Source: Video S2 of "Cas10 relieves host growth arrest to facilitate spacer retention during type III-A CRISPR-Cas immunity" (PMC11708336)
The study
The authors infect Staphylococcus aureus RN4220 carrying the S. epidermidis type III-A CRISPR-Cas system on a plasmid (pCRISPR). They compare single spacers that target different phage transcripts, and test the roles of two of the system's nucleases, Cas10 (cuts single-stranded DNA) and Csm6 (cuts RNA).

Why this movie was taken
It is one of a set of films, one per spacer. Here all the CRISPR genes are wild type and the spacer is spc36, which targets gp36, a phage transcript made from the early promoter. The phage, ΦNM4γ4gfp, carries gfp, so green reports phage gene expression in a cell; grey is phase contrast. Cells sit in a microfluidic chamber at 37°C under flowing medium; phage is flowed in for 20 min, then medium again. Phase contrast was taken every 2 min and GFP every 10 min. Single panel; scale bar 10 µm. The printed clock begins at 0 min pre-infection and the last frame reads 600 min post-infection. The dark four-lobed shapes are not named in the paper.

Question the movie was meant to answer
What happens to cells with this spacer after phage is added, in green signal, division and survival?

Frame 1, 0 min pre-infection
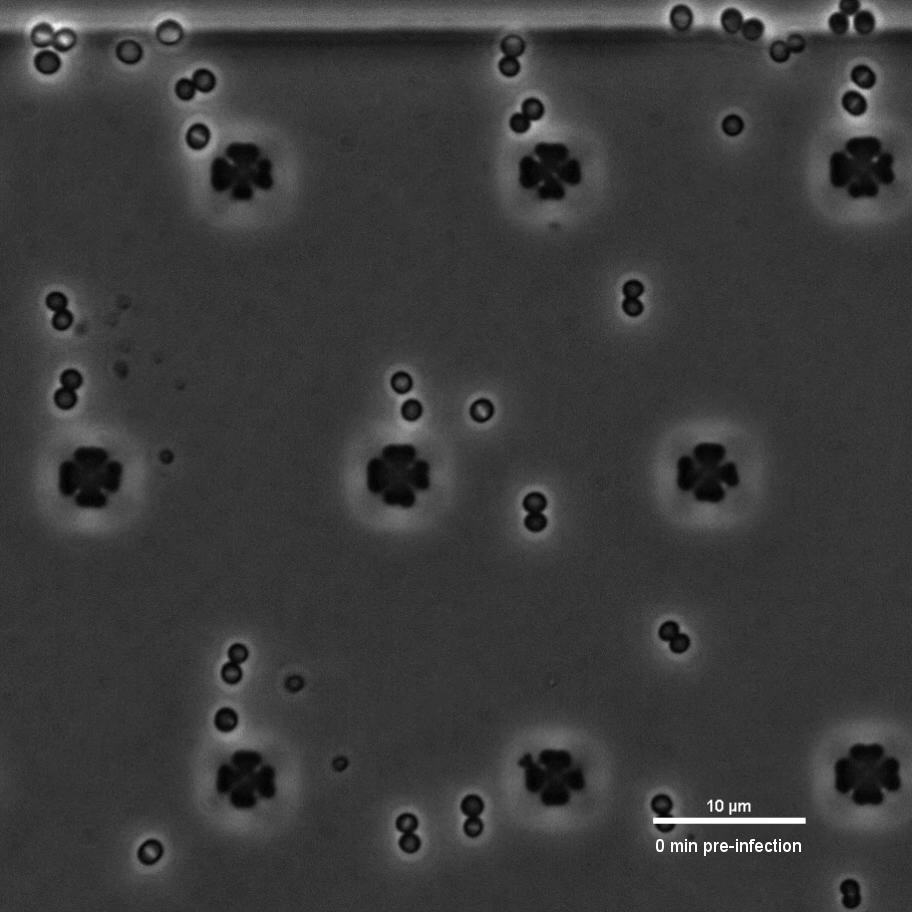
These are *Staphylococcus aureus* cells carrying a type III-A CRISPR-Cas system, an RNA-sensing defence. The Cas10-Csm complex carries a guide RNA made from spc36 and stays idle until it pairs with the gp36 transcript. From other work on type III-A systems, that pairing turns on Cas10, which cuts single-stranded DNA and makes cyclic oligoadenylates. Those messengers switch on Csm6, which cuts phage and host RNA alike, so defence can also stall the cell's own growth. Because gp36 is made from the early promoter, the guide should find its target soon after phage DNA enters, probably before much of the genome has been copied. The experiment asks whether infected cells then clear the phage and go on dividing, stop growing, or lyse, with GFP reporting phage gene expression.

At 0 min pre-infection, no cell shows GFP, as expected without phage. The cells look intact and phase-dark, sitting singly or as pairs of attached daughters. Several round cells have a straight band across the middle, probably a division septum, which suggests that they are in the division cycle, although one frame cannot show growth. The sparse cells leave room for microcolonies. The evenly spaced four-lobed shapes are probably chamber supports rather than cells.

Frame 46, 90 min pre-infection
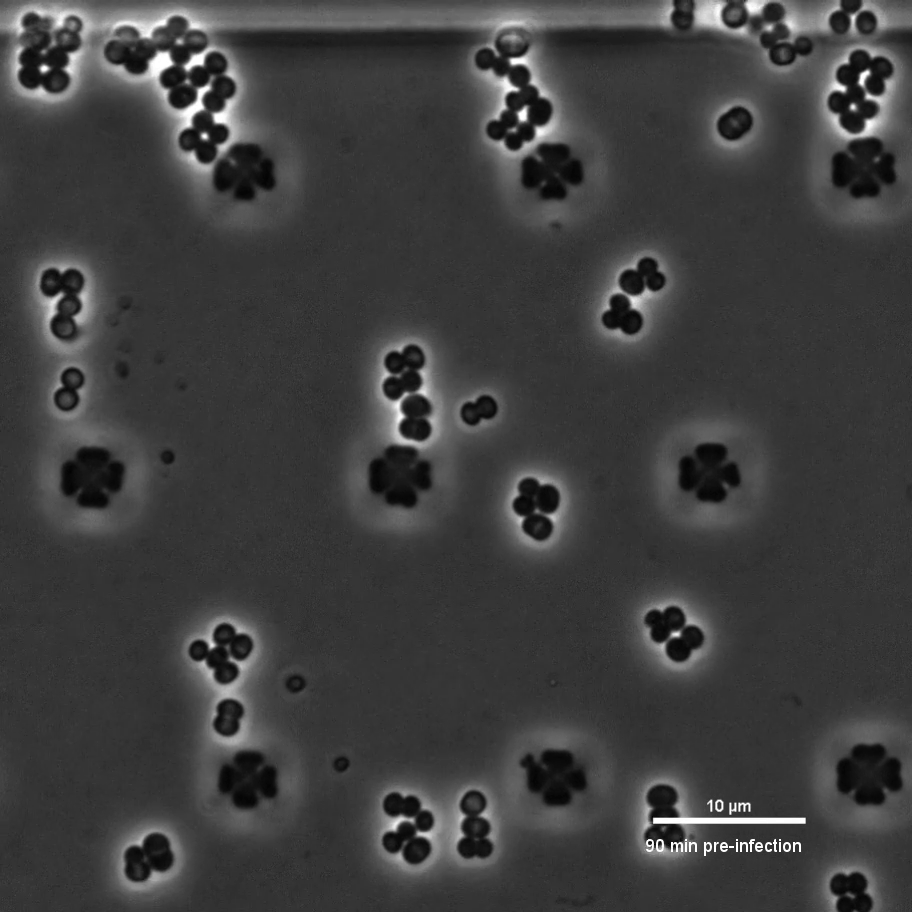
The cells are growing and dividing before any phage arrives, so the CRISPR-carrying population can proliferate while its target is absent. Most founders have become clusters of about four to eight cells, none shows GFP and none visibly lyses, consistent with Cas10 and Csm6 staying idle without gp36 transcript.

The bands were indeed septa: the banded cell beside the upper-left support split by 30 min, and the one near the central support by 60 min. In *S. aureus*, the septum forms first, then wall hydrolases and turgor part the daughters abruptly. Above the central support, a founder split by 30 min and both daughters by 78 min, roughly 30–60 min per cycle. Those daughters divided across the first plane, giving a foursome, as expected from this species' alternating division planes.

Pace varies. One left-hand pair remains two cells, and a lone upper-right cell has only enlarged and begun to divide, probably after a longer lag. Later arrest must be judged against this uneven baseline.

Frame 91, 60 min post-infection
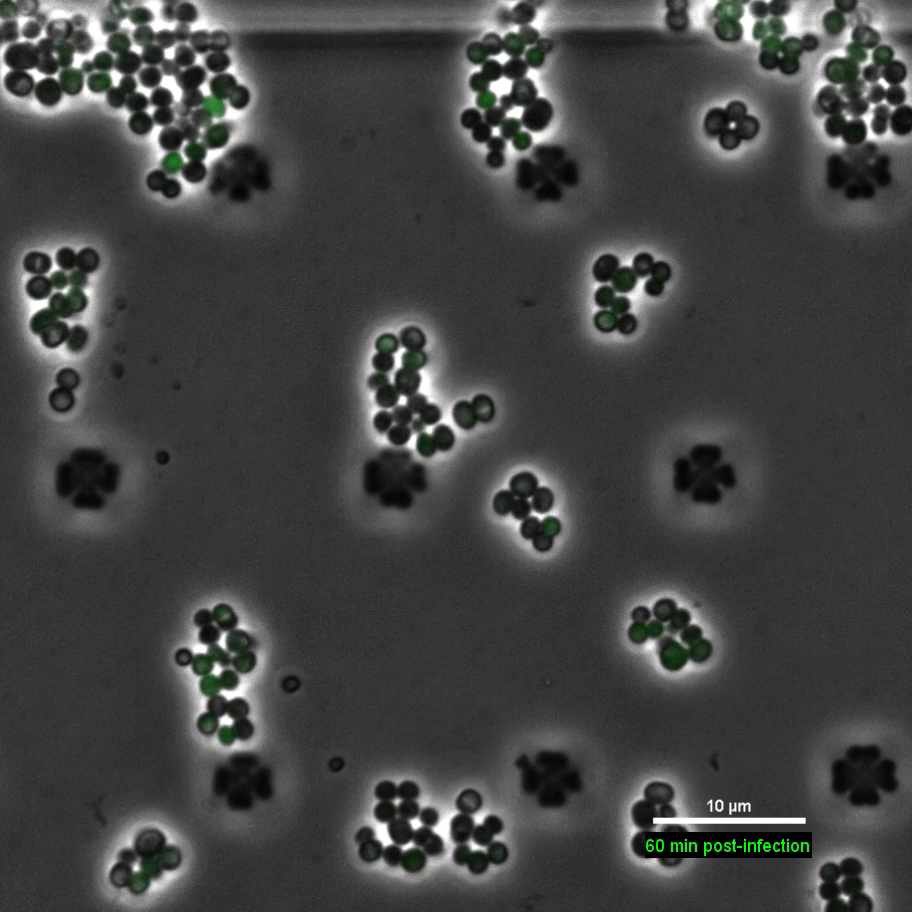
Phage has entered many cells and is expressing its genes, and proliferation has slowed sharply. The "pre-infection" clock counts upward, so phage arrived about 30 min after the previous frame. Clusters kept dividing until then, and the late-starting upper-right cell reached four. GFP is absent at 0 and 16 min, faint in scattered cells by 30 min, and widespread but uneven by 60 min. Expression and GFP maturation probably account for the lag. Type III immunity needs a transcript, so some phage expression before or during defence is expected. Two cells in the upper-left cluster brightened sharply after 44 min, perhaps because defence is lagging there.

From 16 to 60 min, the central and left-hand clusters barely add cells, and the upper-right foursome stays at four without visible GFP. Csm6 cleaving host RNA could cause this stall, but phage takeover could too. Because the foursome stalls without detectable phage expression, infection too weak to see, or the switch to phage-carrying medium, may also contribute. No clear lysis is visible. The unlabelled left-hand pair was already static, so it says nothing about CRISPR arrest.

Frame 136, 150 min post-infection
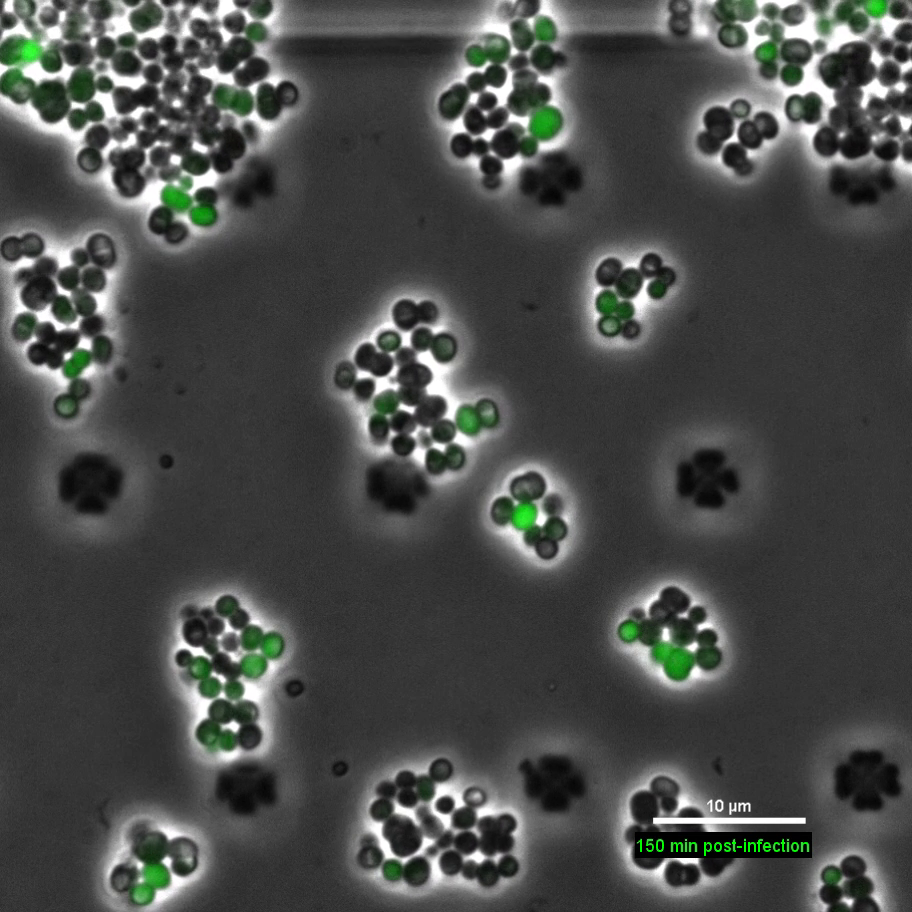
The population is splitting into cells that resume division and cells that stay GFP-bright and barely divide. The upper-left, central and bottom clusters clearly add cells. The upper-right foursome, barely changed at 120 min, has about seven cells by 150: its three unlabelled cells divide, while the one that gained faint GFP does not. The earlier slowdown was therefore at least partly reversible, as expected if phage transcripts are cleared and Csm6 activity subsides, although uninfected cells could also contribute.

One of the two bright upper-left cells divides by about 120 min, and its daughters then dim. GFP is probably being diluted after expression falls, so early brightness did not doom that cell. Its neighbour at the cluster tip stays bright, and another tip cell brightens after 120 min.

Elsewhere, single cells brighten strongly and some are swollen, such as the one above the top-middle support. Phage expression probably persists there while division is blocked. The small clusters holding bright cells right of centre scarcely grow. At the edge of the upper one, a cell without clear GFP loses about half its phase darkness between 60 and 150 min, so it may be slowly leaking cytoplasm. The left-hand pair remains two, now with faint GFP. No abrupt lysis is visible.

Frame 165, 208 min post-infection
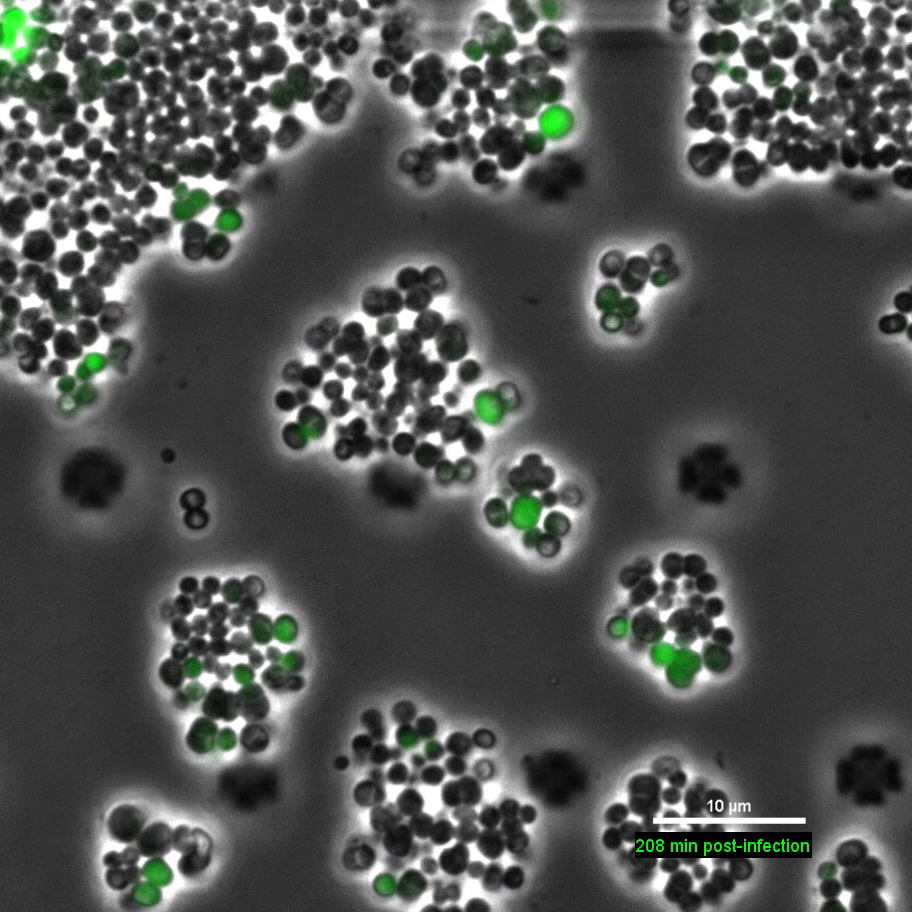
The recovering cells now dominate, multiplying at near their pre-infection pace while GFP-bright cells mostly stay arrested beside them. The central cluster goes from about 25 to 60 cells in 58 minutes, and the upper-left cluster expands into the left-hand one. Most of the added cells are GFP-dim. GFP was widespread earlier, so many probably descend from infected cells that silenced the phage, let Csm6 activity subside and diluted their GFP by dividing. Uninfected cells may contribute too.

Arrest is set cell by cell. The bright cell just below the central cluster widens from about 1.6 to 2.0 µm, roughly doubling in volume, yet does not divide, so it still makes material while division is blocked. The lower cluster right of centre now adds dim cells around its bright, swollen ones. The small cluster above it barely changes even as its GFP fades, so falling phage expression does not guarantee immediate regrowth. The cell already fading at that cluster's edge becomes a faint ghost by about 180 min, and a GFP-positive cell at the left-hand tip turns pale; both are probably losing cytoplasm.

No wave of new GFP follows, suggesting little phage spread, although expression intensifies in a group at the upper-left corner. The unlabelled pair above the lower-left cluster drifted in.

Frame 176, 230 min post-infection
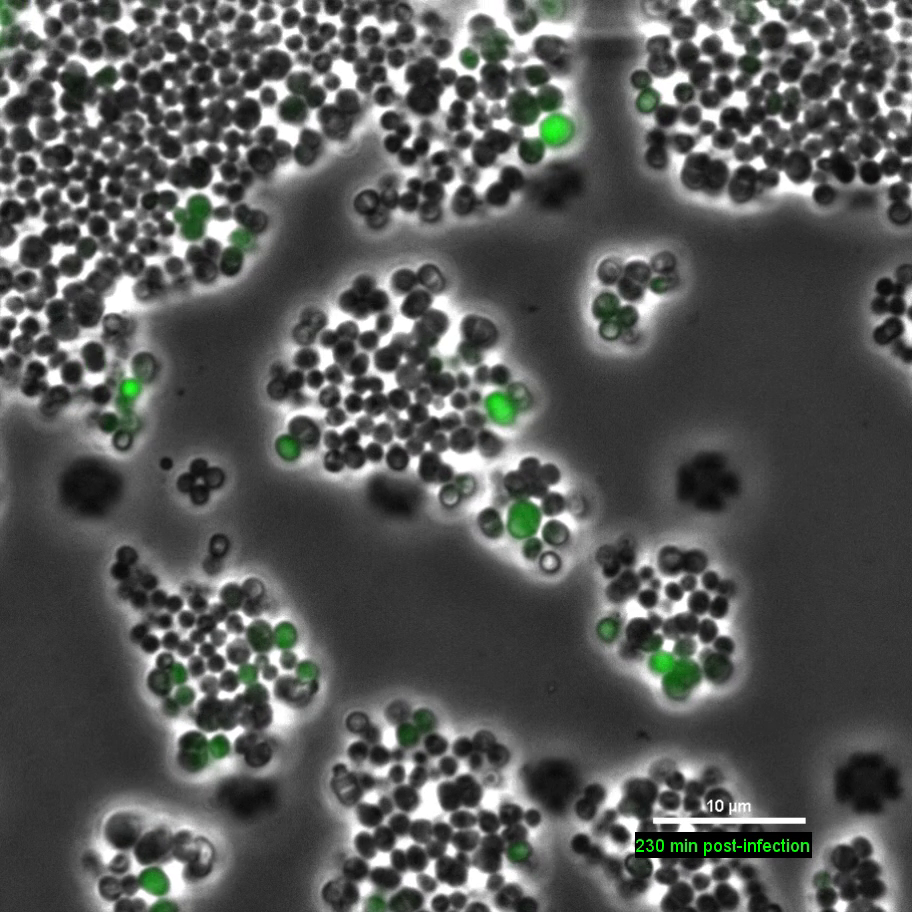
The recovered population keeps expanding, while the arrested cells mostly lose GFP without resuming division. GFP-dim cells account for most of the increase: the upper-left and upper-middle clusters close the gap between them, and the lower-left cluster extends a new group of dim cells. The unlabelled pair above it becomes a foursome in one abrupt step between 216 and 218 min, splitting across the earlier plane, so cells without detectable phage expression cycle normally.

The swollen GFP-positive cells beside and below the central cluster remain undivided. The one below is now about 2.1 µm wide and dimming, partly because its GFP is spread through a larger volume. The small cluster right of centre still has not grown, and several of its cells are pale. One GFP-positive cell at the upper-left cluster's edge loses more than half of its signal and looks pale without dividing, so dilution cannot explain the change. Leakage through a damaged envelope would fit, but so would the cell tilting or moving out of focus, and these frames do not decide between them. No new GFP wave appears among neighbours. The bright corner group was largely pushed out of view by growth, so its disappearance does not show silencing.

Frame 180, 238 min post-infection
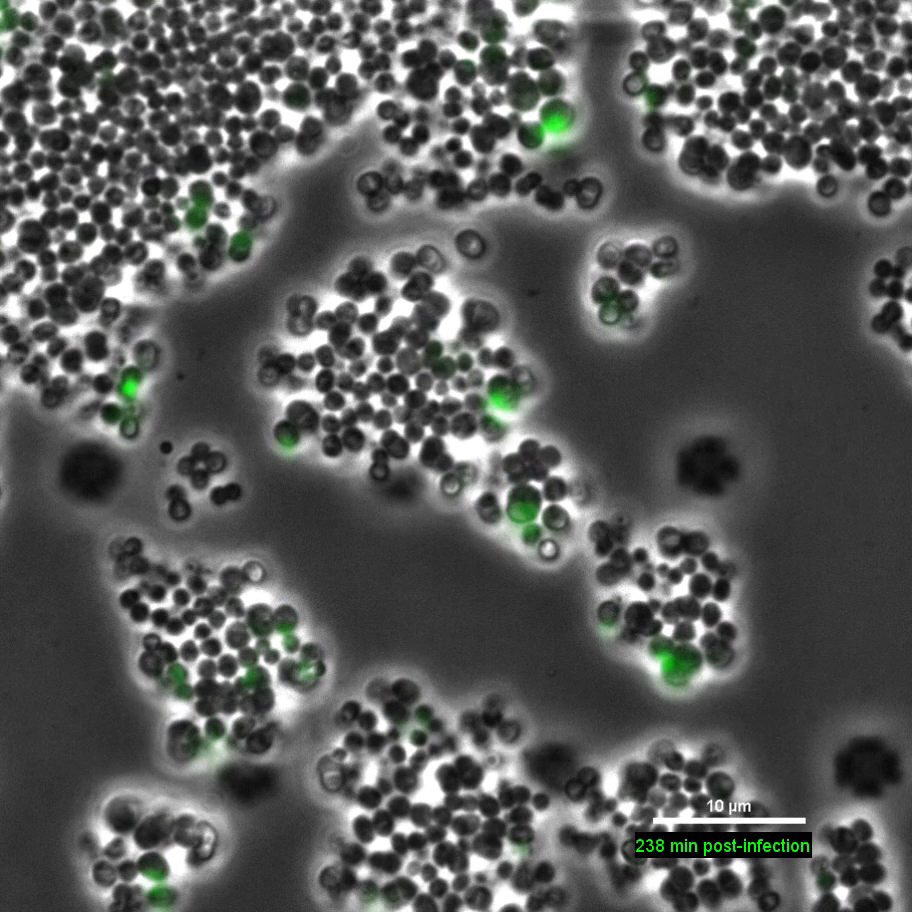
Growth continues, but over these eight minutes the clearest new process is dispersal: loosely attached cells leave one cluster and settle at another, so not every local gain is division. The foursome near the left-hand support stays at four. A cell from the pair above the lower-left cluster reaches it by 232 min, and further pairs appear beside it by 238. An oval cell turns up above the central cluster at 234 min, and dark cells gather along the upper-middle cluster's lower edge at 236–238. Flow probably carries such cells after wall hydrolases and crowding loosen them. Cluster counts therefore mix growth with immigration.

The swollen cells beside and below the central cluster remain undivided, the small cluster right of centre still has about ten cells, and no clear lysis appears. GFP, sampled every 10 min, seems to be held over from 230 min while the cells shift beneath it, so its displacement from cells is not leakage, nor is the newly green cell at the upper-left cluster's edge new phage expression.

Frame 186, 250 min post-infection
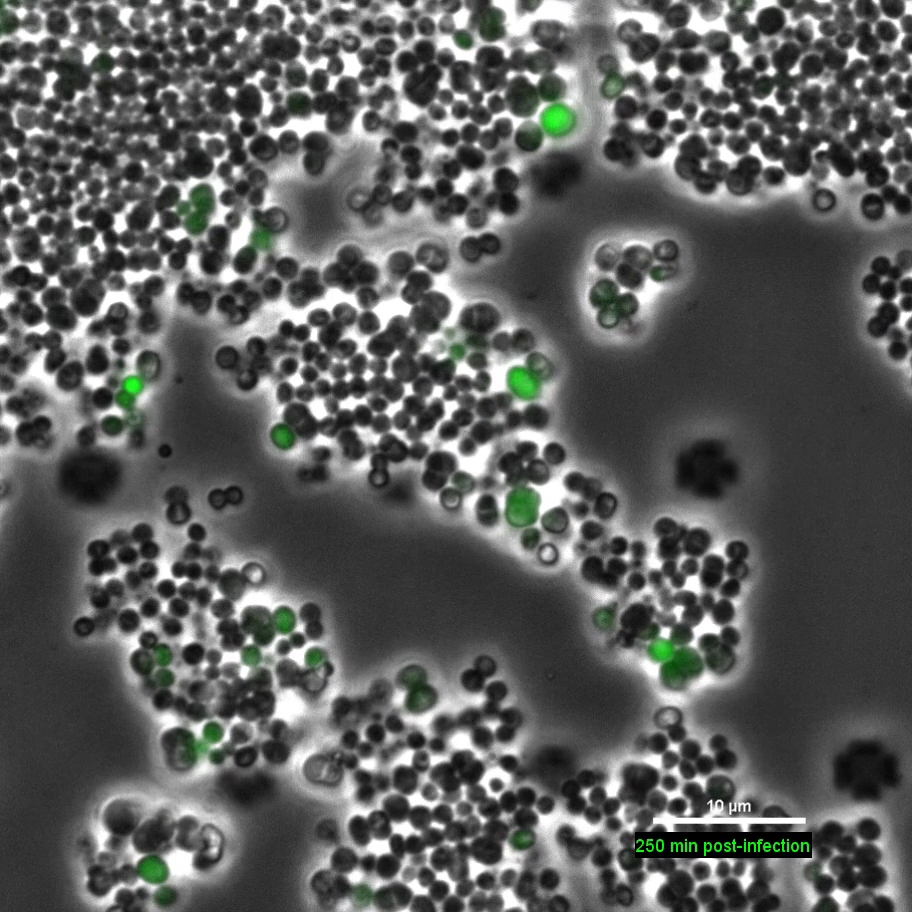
Growth and dispersal are now joining separate clusters, while the brightest GFP-positive cells stay arrested. A foursome appears between the upper-left and central clusters at 242 min, and by 244 cells bridge much of that gap, far too fast for division. They were probably carried there by flow. The foursome at the left-hand support leaves after 242, and cells along the upper-middle cluster's lower edge detach by 240, so attachment there was temporary.

Dispersed cells remain viable: the oval cell above the central cluster snaps into two daughters between 240 and 242 min. Drifting pairs and foursomes therefore probably seed new growth.

The swollen cells beside and below the central cluster keep GFP without dividing, and the small cluster right of centre still has about ten cells. Refreshed GFP at 240 and 250 min realigns with cells, supporting the held-over reading, and the supposedly new green edge cell is unlabelled at 240. No GFP wave or clear lysis appears, so phage spread still looks limited.

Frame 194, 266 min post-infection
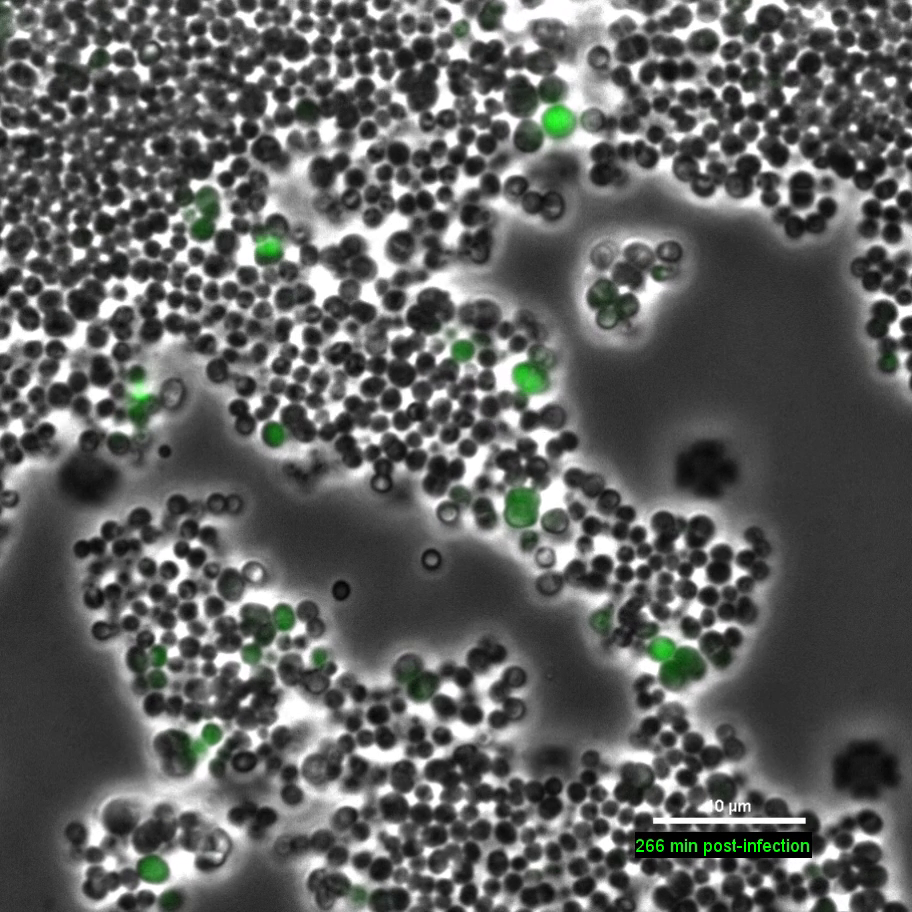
The recovered cells keep multiplying, and their microcolonies are fusing into a near-continuous layer. Cells fill most of the gap between the upper-left and central clusters by about 260 min, and the lower-left and bottom clusters now touch. Sixteen minutes is less than one division cycle, so growth pressure and cells sliding or settling probably contribute alongside division. Dispersal continues: lone cells appear in the channel below the central cluster at 258 and 264 min.

At the seam between the upper-left and central clusters, a strongly labelled cell appears by 260 min exactly where the edge cell faded between 220 and 250 min, beside the same elongated and ring-like neighbours. It is most likely the same cell pushed back into focus by the closing gap, so its earlier dimming was probably not leakage; renewed phage expression or another cell moving in could add to it. One cell inside the central cluster also brightens modestly. Neighbours stay dim, so spread is not evident.

The large GFP-positive cells beside and below the central cluster remain undivided, and the small right-hand cluster has still not grown. At the left-hand tip, cells rearrange by 264 min beneath held-over GFP, so lysis cannot be inferred there.

